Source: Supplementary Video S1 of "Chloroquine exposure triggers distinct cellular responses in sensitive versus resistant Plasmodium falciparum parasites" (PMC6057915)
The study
The authors expose cultured blood-stage P. falciparum, of chloroquine-sensitive strains (3D7, HB3) and chloroquine-resistant strains (Dd2, FCB), to chloroquine and compare growth, digestive vacuole integrity and the appearance of the living parasites inside human red blood cells.

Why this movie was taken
It is the untreated control for the resistant strain Dd2. Synchronised trophozoite-stage parasites were kept in Ringer's solution without drug for 3 h at 37°C; a companion movie shows Dd2 with 500 nM chloroquine. Single-panel, label-free differential interference contrast (DIC) imaging on a confocal microscope with a 63x water objective; there is no fluorescent marker. The paper says that hemozoin crystals, formed from digested hemoglobin and stored in the parasite's digestive vacuole, appear as dark structures in light microscopy. 50 frames; frame interval and scale are not given, and no clock or scale bar is visible in the frames supplied.

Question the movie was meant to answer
Without drug, where is the dark hemozoin in a Dd2 parasite, does it move and how, and is any dark material seen elsewhere in the parasite?

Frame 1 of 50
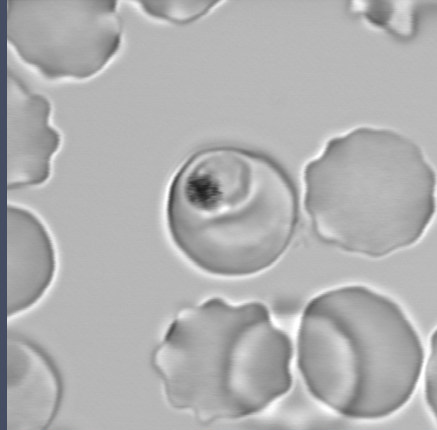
A Dd2 trophozoite is living inside the central red cell, feeding on its host's hemoglobin. It occupies a rounded territory against one side of the host, presumably inside its parasitophorous vacuole, while much of the red cell is still smooth, hemoglobin-filled cytoplasm. Trophozoites are known to take up hemoglobin by endocytosis and deliver it to an acidic digestive vacuole, where proteases release amino acids and toxic heme. The parasite makes that heme safe by crystallising it as hemozoin. Chloroquine blocks this step by accumulating in the vacuole and binding heme; Dd2 resists largely because its mutant PfCRT transporter exports the drug. With no drug here, the movie tests how an undisturbed vacuole holds its crystals.

The hemozoin forms one compact, granular dark cluster at one side of the parasite, so heme crystallisation is well advanced and the crystals appear confined to a single digestive vacuole, although DIC does not clearly resolve its membrane. The rounded profile beside it could be the nucleus or a fold of cytoplasm. I see no comparable dark material elsewhere in the parasite or host cytosol. The host membrane is smooth and intact, while several neighbouring red cells without visible pigment are crenated. Whether the crystals move needs later frames.

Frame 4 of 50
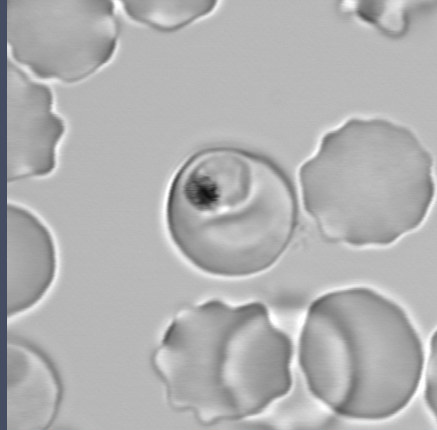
The hemozoin crystals are moving inside the digestive vacuole while the vacuole itself stays in place. From frame to frame the crystals regroup: the roughly even cluster loosens into separate dark patches, then packs densely on the side nearest the rounded profile, leaving a paler, looser zone opposite. The outer limit of the cluster hardly changes, and the parasite and host outlines hold still, so this is not whole-cell drift. The streaky, comb-like texture of the pigment suggests that crystals shift even while the image is being scanned.

Such motion most simply fits crystals loose in fluid and held by a vacuole membrane that keeps them in. Thermal agitation may contribute, but other work links hemozoin motion to parasite viability and proposes chemical propulsion by peroxide breakdown; this movie cannot separate these. I still see no dark material elsewhere in the parasite. The crenated neighbour shifts slightly toward the infected cell, probably carried passively by the medium.

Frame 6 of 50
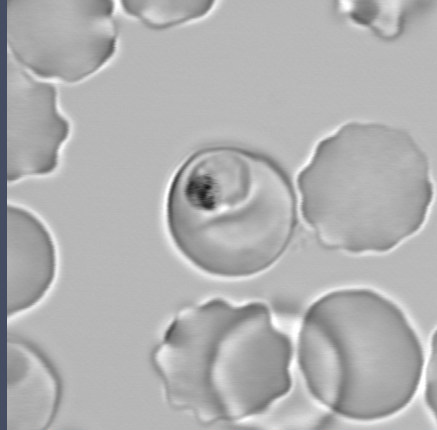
The hemozoin crystals keep tumbling inside the digestive vacuole with no lasting direction. The dense pack beside the rounded profile breaks up: dark material gathers first at the vacuole's lower end, then also on the side facing the nearby host membrane, leaving the former dense side paler and more broken. The packing seen earlier was therefore a passing arrangement, and crystals are not simply collecting at one pole. Each frame shows a new pattern, so they rearrange faster than the sampling can follow individually.

The pigment still stays within nearly the same boundary, and no comparable dark material appears in the parasite cytoplasm or host cytosol. This supports a fluid lumen whose membrane retains crystals, although DIC cannot reveal a leak of protons or small molecules. The red cell lying beneath the lower neighbours slides sideways, probably by passive drift, while the infected cell stays put, so bulk flow probably does not explain the crystal motion.

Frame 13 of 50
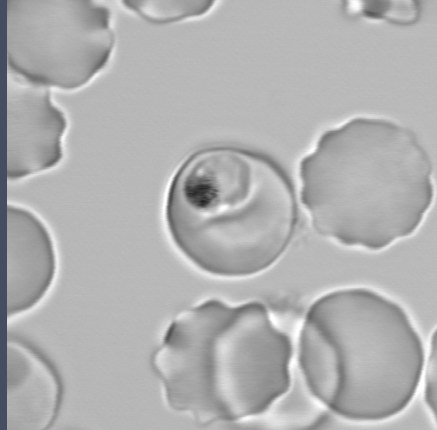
The hemozoin crystals keep churning inside the digestive vacuole, with no sign of settling or slowing. Dense packing lies near the rounded profile and the vacuole's lower end through frames 8 and 9, switches to the host-membrane side by frame 11, thins into a paler, striped cluster at 12, then forms a fuller dark mass at 13. The paling is too brief to mean crystals dissolved or escaped. More likely, rod-like crystals turned or moved through the focal plane, since DIC contrast depends on both.

The limit of the pigment barely changes, and the neighbouring rounded profile holds its shape, so the parasite's surrounding cytoplasm is not visibly churning with the crystals. Motion is therefore local to the vacuole, consistent with a fluid lumen and a membrane that retains its crystals. I still see no stray pigment in parasite or host cytosol. The crenated neighbour shifts and its outline changes, probably because it tilts, while the infected cell remains in place.

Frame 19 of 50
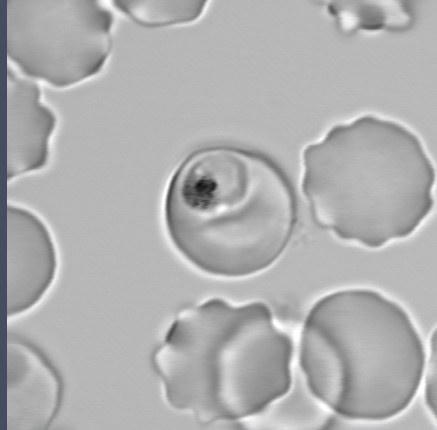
The hemozoin crystals are still tumbling freely in the digestive vacuole, alternating between crowded and dispersed arrangements. The dark mass breaks into separate patches by frame 15, packs toward the middle and lower end at 16, and spreads into a paler, speckled field at 17. Crystals then bunch into a dense core at 18, and by 19 a compact clump lies toward the rounded profile, with finer granules loose around it. The clump is probably crystals overlapping in depth or briefly touching; whether they stick together needs later frames. Pigment keeps to the same compartment and none appears elsewhere in the parasite or host, so crystal retention continues to hold.

The crenated neighbour nears the infected cell around frames 15 and 16, then moves away as its rim changes, probably by rolling. It leaves freely, so I see no stable adhesion, although other work shows that trophozoite-infected cells can display adhesive parasite proteins.

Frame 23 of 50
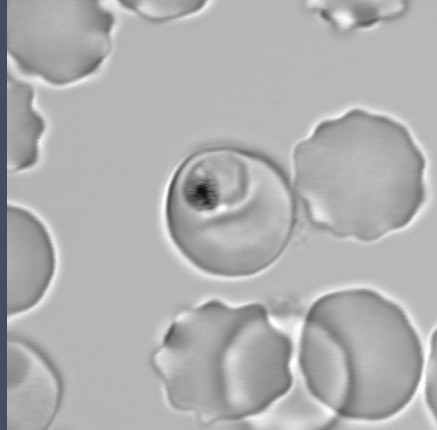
The hemozoin crystals remain separate, mobile bodies in the digestive vacuole: the compact clump left open in the last note comes apart almost at once. By frame 20 it has split into several patches, by 21 it is spread more evenly, and by 22 it is coarsely speckled. A new dense core then forms nearer the middle of the vacuole at 23, with comb-like streaks around it that fit crystals still moving during the scan. Clumping is therefore reversible, which favours brief crowding or overlap in depth over lasting aggregation. The parasite's pigment still stays within the same limit.

The faint grains just outside the host membrane have been there since the first frame and are far paler than hemozoin, so they give no evidence of escaped crystals. The crenated neighbour drifts back until its rim meets the infected cell at 23. Another crenated cell on the infected cell's far side moves the same way, but the red cell beneath the lower neighbours slides the opposite way. Passive drift in uneven local currents probably moves them, and one frame of contact cannot show adhesion.

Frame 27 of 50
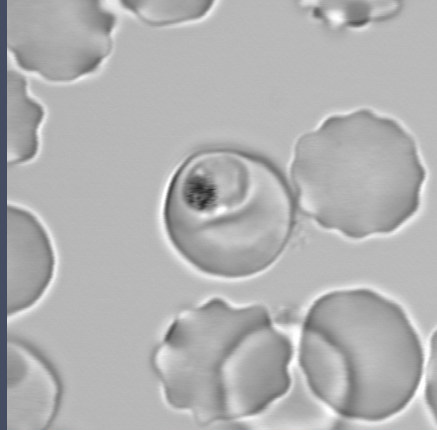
The hemozoin crystals disperse again inside the digestive vacuole, so the dense core of frame 23 was another passing arrangement. It opens into several patches at 24, dark material gathers in uneven clumps at 25 and toward the lower end at 26, and by 27 fine grains are spread fairly evenly across the compartment. More than halfway through the movie, the crystals have neither fused into a fixed mass nor visibly slowed, as expected if the lumen stays fluid. Pigment keeps to the same limit, with none visible in the parasite cytoplasm or host cytosol.

The pale grains outside the host membrane hold their place while the crenated neighbour shifts, so they are probably debris resting on the glass. That neighbour stays close, opening a narrow gap around 25 and 26 and meeting the infected cell again at 27. Its scalloped rim changes as if it were rolling or tilting, which still fits loose contact better than firm adhesion.

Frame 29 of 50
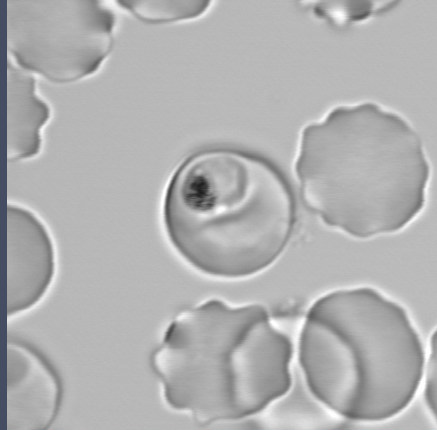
The hemozoin crystals crowd together again inside the digestive vacuole, showing that the even spread at frame 27 was no more lasting than the earlier clumps. Dark material thickens toward the middle of the vacuole at 28, and by 29 it forms a dense core in the upper half, with looser, streaky granules at the lower end. Such quick swings between dispersed and packed states fit separate crystals still jostling in fluid, whether driven by heat or by chemistry. The pigment stays within the same limit and the neighbouring rounded profile is unchanged. I see no dark material elsewhere in the parasite or host cytosol.

The crenated neighbour parts from the infected cell, leaving a narrow gap at 28 that is wider at 29, with no visible tether or pull on the host membrane. This strengthens the case for loose, passive contact. The red cell beneath the lower neighbours slides the same way, as gentle flow would cause.

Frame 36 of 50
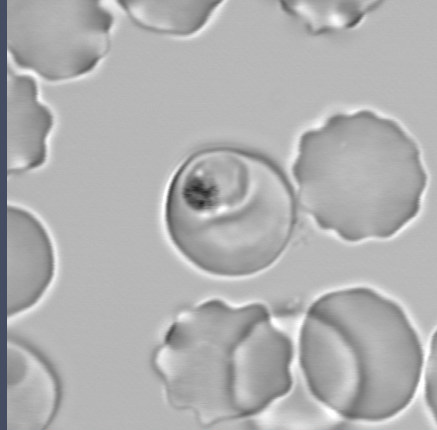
The hemozoin crystals go on rearranging inside the digestive vacuole, with no sign that the motion is running down. The dense core of frame 29 loosens at 30, and dark material then gathers toward the lower end on the host-membrane side by 33. It spreads into a speckled field at 34, collects in one clump near the host membrane and another at the lower end at 35, and by 36 breaks into smaller patches across the middle and lower end, leaving most of the side next to the rounded profile paler. The vacuole keeps replacing each pattern, while its pigment stays within the same limit and none appears elsewhere in the parasite or host. Crystal retention therefore still holds without drug.

The crenated neighbour closes the gap and touches or slightly overlaps the infected cell from 33 to 36, longer than its earlier touches. The host membrane shows no visible pull, so adhesion remains unproven. The crenated cell on the far side meanwhile drifts in from the opposite direction, so a single uniform flow cannot explain all the movement; local currents or individual jostling probably contribute.

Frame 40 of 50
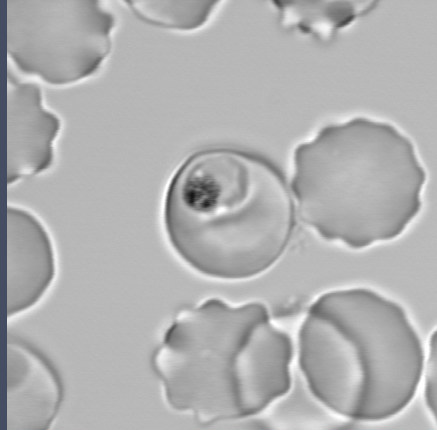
The hemozoin crystals keep shuffling inside the digestive vacuole, and one region again goes from crowded to sparse within a frame or two. Dark material packs toward the nearby host membrane at 37, shifts to the lower end and the rounded profile at 38, draws into a central core at 39, then opens by 40 into separate patches with paler gaps between them. These shifts follow no repeated path, so I see no streaming around the vacuole. This late in the movie, the crystals still behave as separate bodies in fluid. The vacuole keeps its pigment within the same limit, and I see none elsewhere in the parasite or host.

The crenated neighbour stays against or very near the infected cell, shifting slightly along its surface and leaving a thin gap at 39 before touching again at 40. The host membrane is not visibly drawn out, so this looks like loose contact, although its persistence leaves weak adhesion possible.

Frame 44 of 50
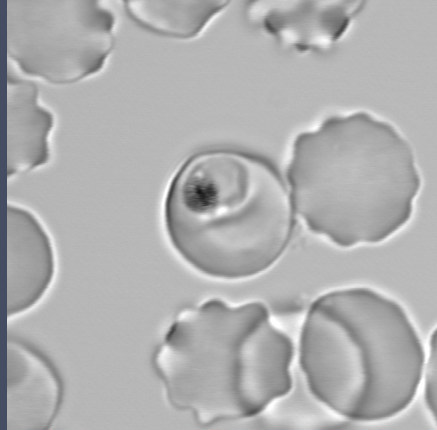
The hemozoin crystals keep reshuffling within the digestive vacuole, at no visibly slower pace than before. They are still in separate patches at 41, but in a new arrangement; they crowd into a denser, taller pack at 42, and split toward the upper end and the lower side near the rounded profile at 43. By 44 the crystals form a dark core beside that profile, with streaky, looser granules around it. No arrangement lasts, so the lumen still seems fluid, and I still see no dark material in the parasite cytoplasm or host cytosol.

The crenated neighbour presses closer to the infected cell: the thin remaining gap narrows, and by 43 and 44 their edges meet along a longer stretch, where they may slightly overlap in depth. The infected cell keeps its round outline and does not move with it, so the neighbour has probably drifted or settled against it. The longer contact leaves weak adhesion open, but only resistance to separation would show it.

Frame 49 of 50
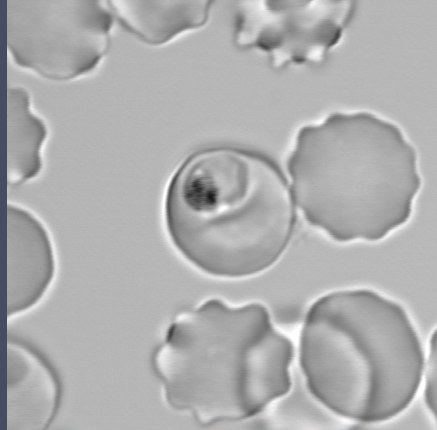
The hemozoin crystals are still tumbling inside the digestive vacuole as the movie nears its end. The core beside the rounded profile loosens at 45, patches with paler gaps open by 47, dark material gathers again near the middle at 48, and by 49 it splits into coarse clumps, the darkest low beside that profile. Across nearly the whole recording, then, this untreated Dd2 parasite keeps its pigment in one compartment, moving in place without net direction. I see no dark material in the parasite or host cytosol. That fits an intact vacuole with a fluid lumen, although neither small-molecule leakage nor the driving force can be judged here.

The crenated neighbour stays against the infected cell while its scalloped outline shifts slightly, as if tilting. Its contact persists without visibly deforming the host, so weak adhesion remains possible. Other loose cells shift in different directions, again arguing against one uniform flow.

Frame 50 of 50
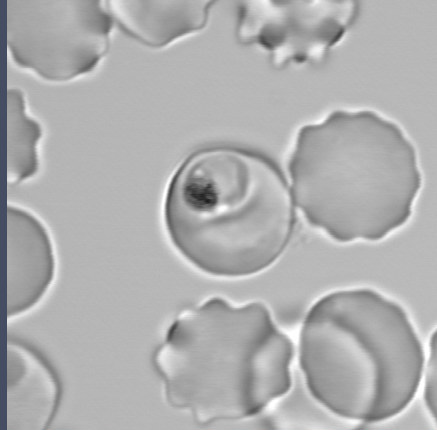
The hemozoin crystals are still moving inside the digestive vacuole in the last frame: the coarse clumps of frame 49 close up into a more continuous, finely grained mass, densest across the lower part and toward the rounded profile. This is one more passing arrangement, with the pigment in the same compartment and no dark material visible in the parasite or host cytosol.

So this untreated Dd2 parasite ends as it began, with hemozoin jostling in place in one vacuole and neither settling nor escaping at this resolution. That is the baseline for the chloroquine movie, where dark material outside the vacuole would suggest that pigment had been released. More clumped or slower crystals would be weaker evidence of damage, because the untreated 3D7 parasite filmed for the same study also holds much of its pigment in one compact clump. One cell cannot show how typical this is, and motion alone does not prove that the vacuole is acidic or making new hemozoin.

The crenated neighbour stays in contact without deforming the host, so adhesion remains undecided.

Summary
A Dd2 trophozoite lives inside an intact host red cell. In other work, such parasites digest hemoglobin in an acidic vacuole and crystallise the released heme as hemozoin. This one starts the movie with a dense crystal cluster about a quarter as wide as its host cell, so crystallisation is already well advanced. The crystals then rearrange throughout, within a nearly fixed boundary. They loosen and repack by frame 4, and form a fuller dark mass at 13. A clump at 19 breaks apart by 20, and the crystals are fairly evenly spread at 27. They crowd into a dense core at 29, separate into patches at 40, and close into a denser mass at 50. Most arrangements are unrecognisable one frame later and nearly all within two, and the motion does not visibly slow. The host and the rounded profile beside the vacuole (possibly the nucleus) nearly hold still, so the motion is local. A fluid lumen with a crystal-retaining membrane explains this best. Elapsed time cannot be given because the frame interval is unknown.

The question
The dark hemozoin lies in one compact compartment at one side of the parasite, presumably its digestive vacuole. It moves by continual jostling and tumbling in place, without lasting direction; frames 1, 13, 27, 40 and 50 show different crystal patterns within nearly the same limit. I saw no dark material elsewhere in the parasite or in the host cytosol, although small dark bodies of that kind are plain in the study's movie of a chloroquine-treated 3D7 parasite. A faint dot fixed on the host membrane and pale grains just outside it never move, so they are probably surface debris. For this cell, the movie answers the question clearly on location and presence of motion. It answers only partly how the crystals move, because sampling is too coarse to follow single crystals and the cause is hidden. Very small or out-of-focus pigment could be missed, and small-molecule leakage is invisible in DIC.

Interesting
First, crystal clumping is reversible: the clump at frame 19 splits by 20, and the core at 29 loosens by 30. In the companion Dd2 movie with chloroquine, the pigment is denser and much of its pattern carries over from one frame to the next. The untreated 3D7 parasite also keeps a compact clump, so with one cell each and no stated frame intervals this cannot be assigned to the drug. Crystals here probably do not stick firmly, though overlap in depth could mimic clumping. I am fairly confident of the reversal, but not of its cause. Fast three-dimensional tracking in live and gently killed parasites, with peroxide levels varied, could separate thermal from chemical driving.

Second, the crenated neighbour touches intermittently, then stays at or near the infected cell from about 33 to 50. Parasite-made surface proteins of the PfEMP1 family can bind uninfected red cells (PMC3958005) and could cause weak adhesion, but chance settling is at least as likely. Confidence is low. Optical tweezers could measure the separation force against uninfected pairs.

Third, the infected cell stays smooth while some neighbours are crenated. Infection might alter the host's shape response, but smooth cells without visible pigment are present too, and the uninfected cells in the untreated 3D7 movie are not crenated, so crenation probably varies with the preparation. Confidence is low. Many infected and uninfected cells should be scored across media and surfaces, with a DNA stain to identify young parasites.

